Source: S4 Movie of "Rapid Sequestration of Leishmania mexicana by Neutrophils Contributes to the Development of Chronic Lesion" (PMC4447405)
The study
The authors inject the protozoan parasite L. mexicana into the ear skin of mice and test what neutrophils, which arrive early at the site, do to the immune response, by comparing normal mice with mice that lack neutrophils.

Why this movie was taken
It is the neutrophil-depleted half of a pair; the matching movie shows a mouse given a control antibody (RR3-16). This CD11c-YFP mouse was given the neutrophil-depleting antibody 1A8, then 10^6 metacyclic L. mexicana in the ear dermis. At 24 h after infection it was anaesthetised and the ear imaged live by 2-photon microscopy. CD11c-YFP marks dendritic cells (shown green to yellow); DsRed marks the parasites (red). Neutrophils carry no label here. Single panel, about 30 frames, roughly 1 min apart, with a printed clock running from 0 to 29 min. Scale bar 20 µm according to the caption.

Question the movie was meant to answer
Without neutrophils, where are the dendritic cells relative to the parasites, and how do they move, both near the parasites and further away?

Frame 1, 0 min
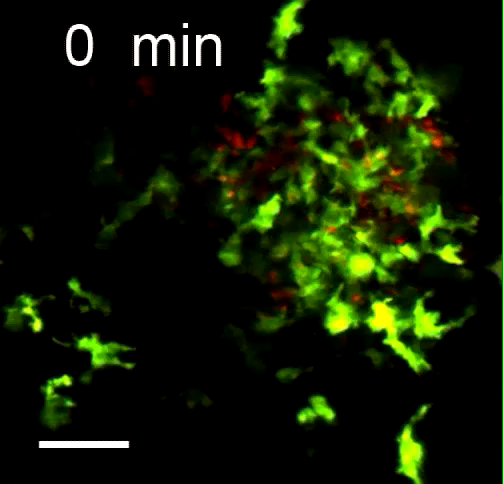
The dermis of the ear is hosting a young *L. mexicana* infection, 24 h after metacyclic parasites were injected, in a mouse depleted of neutrophils with 1A8. In uninfected mouse ear, dermal dendritic cells crawl through the matrix at nearly 4 µm/min; within minutes of *L. major* injection they stop and engulf parasites with long pseudopods (PMC2583051). Such cells can carry antigen to the draining lymph node to prime T cells. Needle injury and parasites usually bring neutrophils in within hours. In *L. major* infection, most parasite-bearing dendritic cells at 24 h carry neutrophil markers, suggesting they ate infected neutrophils (PMC3280984). Removing neutrophils asks whether dendritic cells reach the parasites more readily, and whether they then stop or keep crawling.

At the start, CD11c-YFP cells are already massed at the infection focus, packed so tightly that individual outlines merge, with DsRed parasites scattered among them. Recruitment therefore largely preceded filming, probably including monocyte-derived cells that have switched on CD11c. Some parasite signal overlaps YFP, suggesting contact or uptake, although cells stacked in depth could look the same. Other parasites, along the margin of the focus, have little YFP around them. Cells at the rim and in the parasite-poor dermis are separate, several branched or elongated, a shape compatible with probing or migration. Movement cannot yet be judged, and unlabelled neutrophils cannot be assessed here.

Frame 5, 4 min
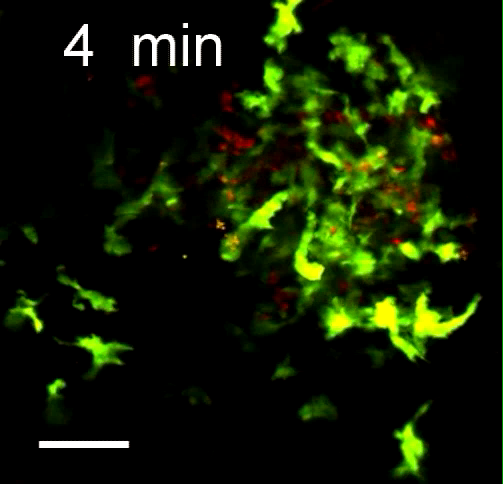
The dendritic cells are remodelling their processes while most of their bodies stay where they were, so over these four minutes they look more like cells probing in place than cells crawling through the dermis. At the rim of the focus, one cell's thin process becomes a thick, curved arm within about two minutes and keeps that form, while a neighbour's projection shortens slightly. Away from the parasites, one cell stretches out and another gains a swelling at its end, yet the nearby branched cell barely shifts. Actin-driven protrusion and contraction probably power these changes.

The main DsRed clusters hold position, as expected if the parasites are inside cells or trapped in matrix, though neither is shown. Inside the focus, a hooked cell brightens, fades and brightens again, which depth shifts could produce, so I would not call it an arrival. Grainy mixed-signal spots at the margin also come and go, and are not good evidence of uptake.

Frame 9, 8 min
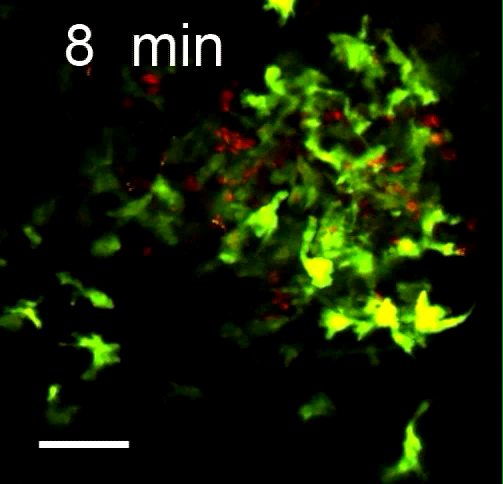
Most dendritic cells keep reshaping around the parasites with little net travel, but one cell beyond the focus appears to crawl. Its rear edge advances about 7 µm between 5 and 8 min, roughly 2.4 µm/min, as the still-bright cell leaves the field sideways; shortening of its rear could add to this. At the rim of the focus, one cell's thick curved arm thins to a taper while its body stays put, so that extension was not followed by forward crawling. Its neighbour two cells along puts out a new short process at about 7 min. The hooked cell inside the focus ends with a bulkier end, but it nearly vanished at 7 min just as cells and parasites on the flank brightened, so a depth shift contributes to both.

One DsRed spot departs from the otherwise stationary parasites: it shifts roughly 8 µm over four minutes and ends against a rim dendritic cell. That is far too slow for free swimming, so it was probably carried by a cell, perhaps an unlabelled phagocyte, or pulled by a dim process. Contact is plausible; uptake is not shown.

Away from the parasites, the branched cell draws in its arms and another cell spreads a new foot, so protrusion activity is not confined to the focus.

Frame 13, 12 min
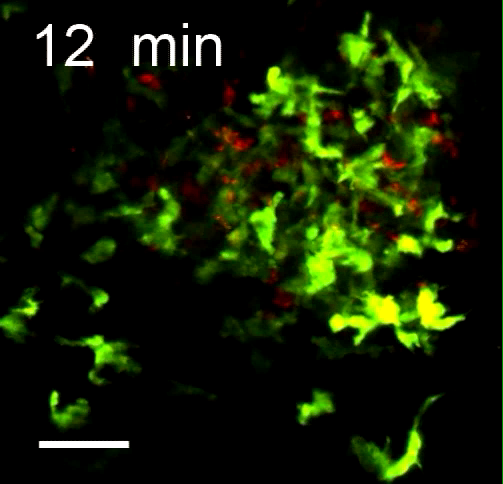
The dendritic cells in the parasite focus keep rearranging their arms while their bodies stay near the same parasites, so local probing still fits better than directed crawling. The hooked cell loses its long process, leaving a rounded knob above the body by 11–12 min. Retraction is possible, but the cell dims at 10 min exactly as the flank cells and parasites brighten, so tilting or a depth shift could hide the process too. Nearby, an apparently continuous YFP band parts into an elongated piece and a star-shaped cell, suggesting two cells whose arms had touched or overlapped.

The star-shaped cell keeps one arm beside DsRed parasites. Two parasite spots there draw together into one crescent at the arm's tip, perhaps pulled by that cell, but YFP overlap falls, so uptake is no better supported. Along the rim, what appears to be the travelling DsRed spot continues about 10 µm further, past one dendritic cell to the top of the next, at a pace that suits a crawling carrier; it is lost at 11 min, so the link is probable.

Away from the parasites, one cell spreads a broad, thin sheet from one end over about 7 µm while its opposite process lengthens, and its body barely advances. The bright cell leaving the field beyond the focus is gone by 12 min, which favours crawling.

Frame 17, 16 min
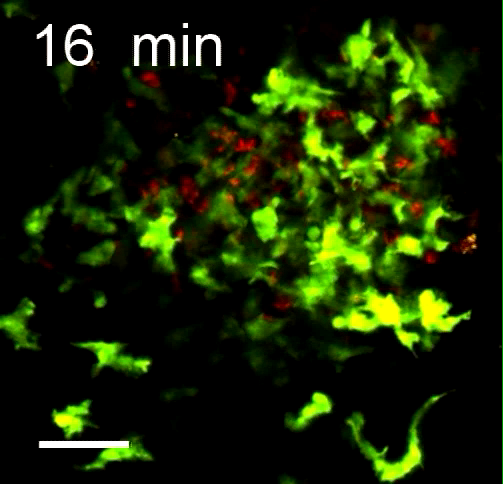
In the middle of the focus, one dendritic cell is now pulling in its arms, still with little travel. It shortens its tapered tail and upper process, mostly after 13 min, and becomes a more compact body, probably by actomyosin contraction. The star-shaped cell keeps its arm, but the tip turns ragged by 16 min, and the DsRed crescent now lies about 2 µm to its side as a separate signal. Contact there has become looser, which weakens the idea of uptake.

One parasite spot moves again: it leaves the top of a rim dendritic cell and creeps about 6 µm inward to the next one by 15–16 min. It is probably the traveller seen earlier, so its contact with each cell looks transient; an unlabelled carrier remains possible.

Away from the parasites, the cell with the broad sheet narrows it into a forked arm while its body holds. A dendritic cell also emerges beyond the focus as a neighbour fades. On the flank facing the sparse dermis, YFP cells and DsRed parasites become visible together, the YFP area growing by about 60%. Cells and stationary parasites brightening in step points to a depth shift more than to arrival.

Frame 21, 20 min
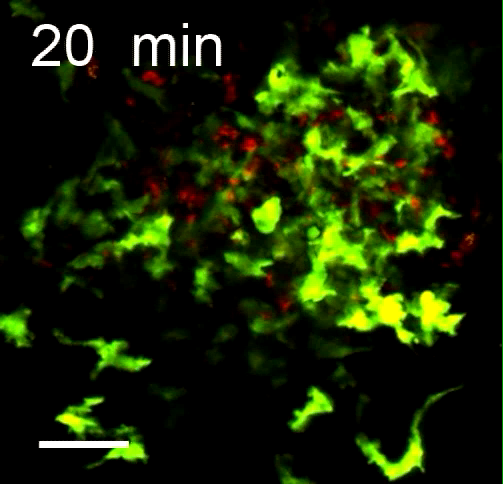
The dendritic cells continue to extend and retract arms independently of one another, still with little travel, which fits local sampling better than a coordinated response. The compact cell in the middle of the focus absorbs its last knob by about 18 min and then stays smooth and rounded beside the same parasites, supporting true retraction rather than tilting. Over the same minutes, the cell on the flank opposite the rim group goes from star-shaped to a band reaching outward, though overlap with a neighbour could account for part of that length. In the upper focus, the star-shaped cell extends its ragged arm by about 2 µm into a rod-like shape by 19 min, probably by actin-driven protrusion.

Away from the parasites, the branched cell sends out a thin process about 5 µm longer, the U-shaped cell shortens one arm until 19 min and then starts to push it out again, and another cell draws in its arms. Remodelling is therefore similar in both zones. Most DsRed clusters stay put, though many dim at once at 18 min as the depth of view shifts. One spot below a rim cell disappears by 19 min, and another appears farther out at 20 min; carriage or that depth shift could explain this, and uptake remains unproven.

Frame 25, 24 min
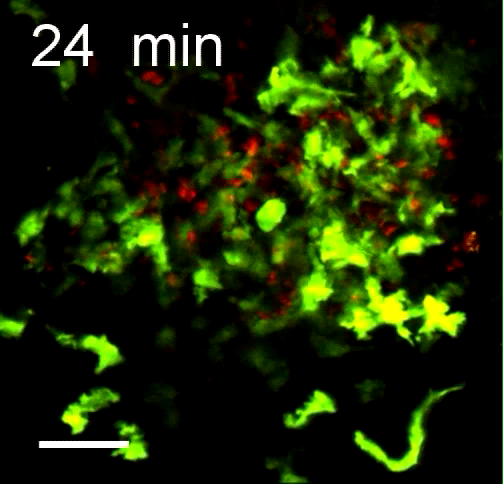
The dendritic cells are redistributing protrusion from one side to another, with their bodies still largely anchored. On the focus flank, the band-shaped cell loses its outward reach and gathers into a compact body, while an arm below it becomes continuous by 22 min and lengthens toward a DsRed spot. By 24 min that spot shows mixed signal at the tip, making contact plausible, but depth overlap could look the same and engulfment is not shown.

Away from the parasites, the branched cell thickens a lower process by 21 min, then withdraws its opposite arm by about 6 µm, mostly after 22 min, and rounds up. Actomyosin contraction probably drives that retraction. Its neighbour instead widens a narrow arm into a broad lobe. The U-shaped cell loses its ragged edges yet keeps both ends in place, suggesting reduced side protrusion rather than travel.

Within the focus, the compact cell remains rounded beside its parasites. The rod-like arm in the upper focus persists and broadens, so it is a more stable protrusion than most. Most parasite clusters hold position.

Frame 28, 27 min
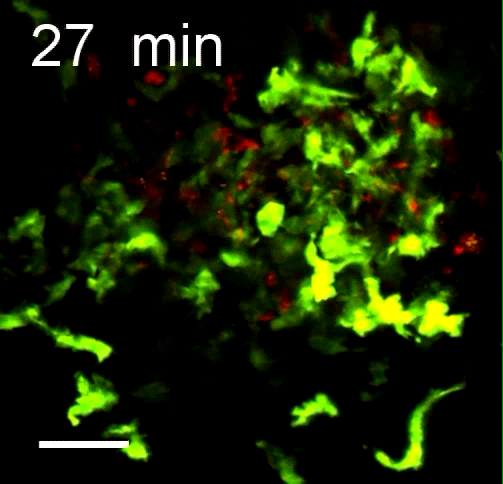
The dendritic cells away from the parasites remain as active as those in the focus, and two of them now shift their bulk slightly as they reshape. The U-shaped cell draws in one arm by about 6–7 µm, progressively and mostly after 25 min, while its opposite tip stays put, as if anchored there while actomyosin shortens the rest. Outside the focus, two neighbours close the gap between them: one extends toward the other's thin tail, and they appear to touch by 26–27 min. The tailed cell, the branched one seen earlier, pulls up its rear and moves its bulk about 3 µm toward that neighbour. Contact is plausible, though overlap in depth is possible. The cell below them pushes up a new process from 25 min as its opposite bulb thins to a hook, and its bulk follows by nearly 3 µm.

In the focus, the flank cell's arm and the mixed-signal spot at its tip are gone by 25 min. Many parasites dim at once and the YFP area on that flank falls by over a third, so a depth shift is likely and uptake there is not supported. In that same minute a bright upward neck appears on a cell just inside the rim, probably the earlier hooked cell, while its body brightness is unchanged; the shift probably exposed it. The compact cell stays rounded.

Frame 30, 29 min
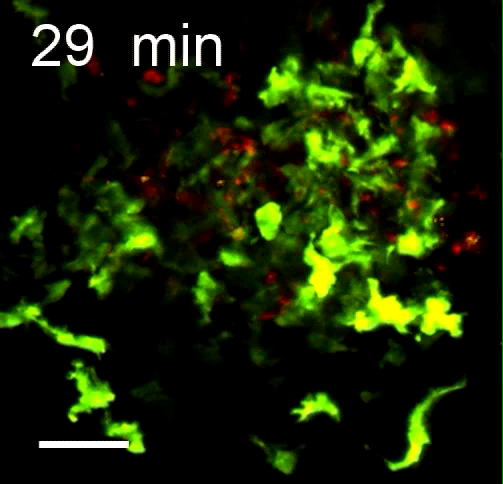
The dendritic cells end the movie still massed around the parasites and moving their processes more than their bodies. Away from the focus, the U-shaped cell draws its shortening arm in another 3 µm or so, mostly after 28 min, while its opposite tip holds, which supports sustained contraction against an anchor. The cell redirecting its protrusion lengthens its new process, which forks into small tips, and the neighbour below sends up a thin extension toward it. The two cells that closed their gap still appear joined.

At the top of the focus, one cell lengthens its process by about 3 µm, while a flank cell loses side projections and becomes spindle-shaped. One DsRed signal at the outer margin splits, and part lies about 3 µm farther out, perhaps carried by an unlabelled phagocyte.

Over 29 minutes, dendritic cells probe both zones. The few cells that can be followed at the focus shift less than 3 µm overall, whereas two cells in the sparse dermis shift their bulk about 7–8 µm and another left the field. Close association with parasites is clear, but uptake is not proven, and one mouse alone cannot show an effect of neutrophil loss.

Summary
Neutrophil-depleted ear dermis, 24 h after *L. mexicana* injection, holds dense CD11c-YFP cells around DsRed parasites from 0 min, so most recruitment preceded filming. In uninfected ear, dermal dendritic cells crawl at nearly 4 µm/min, and they stop within minutes of *L. major* injection and extend pseudopods (PMC2583051). The cells here resemble that arrested, probing state: they extend and retract arms independently while most traceable bodies stay put. In the focus, a tapered cell (8–13 min) withdraws its processes by 18 min and stays compact to 29 min. A star-shaped cell lengthens and keeps one arm from 19 min.

Away from the parasites, a U-shaped cell (16 min) loses its side projections by 24 min and draws in one arm by 29 min, probably by actomyosin contraction. Two neighbours there shift their bulk by about 7 µm late in the movie, and another cell leaves the field by 12 min. Most parasite clusters hold position. Contacts look plausible but often transient, and uptake is not shown.

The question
The movie answers it partly. Location is clear: dendritic cells crowd among and around the parasites in every frame. About 80% of the DsRed area outside the bright cells lies within 3 µm of YFP, against roughly 45% expected by chance. In the control movie (RR3-16), YFP cells are sparser and the figures are about 40% and 28%, so association looks closer without neutrophils. These are single fields with different display settings, and the gap narrows if only the brightest DsRed is counted.

Movement is less certain. In both zones cells mainly reshape. Three traceable cells at the focus move less than 3 µm net, while farther away some stay put and others shift about 7 µm or crawl out of view. In the control, one cell crawls about 20 µm in 21 min while two others stay within 2 µm, so no clear difference in motility emerges. Crowding hides tracks in the focus, and depth shifts mimic movement and contact. A causal answer requires tracking and replicate mice.

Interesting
1. One focus cell rounds up smoothly beside parasites (16–29 min) while its neighbours stay branched. It could be digesting cargo, maturing, preparing to divide or dying. Rounding is fairly certain, since it persists through depth shifts; its cause is unknown. Imaging volumes with death and maturation reporters, and following its fate for hours, would help.

2. The flank facing the sparse dermis fills with YFP cells and DsRed between 0 and 17 min, which could mean the cluster is expanding. Depth drift is more likely: both signals rise and fall together, dropping at 8, 11, 18 and 25 min, while a hooked cell inside the focus often changes the opposite way. Drift-corrected stacks registered to collagen, or photoconverted dendritic cells, would separate these.

3. One parasite signal appears to travel more than 20 µm along the rim (about 4–13 min) and then inward by 16 min, at roughly 2–3 µm/min, touching several dendritic cells without staying. It is lost at 11 min, so its continuity is probable. An unlabelled monocyte or residual neutrophil may carry it; in another study 1A8 removed 85% of ear neutrophils (PMC3280984). Labelling both cell types would test this.

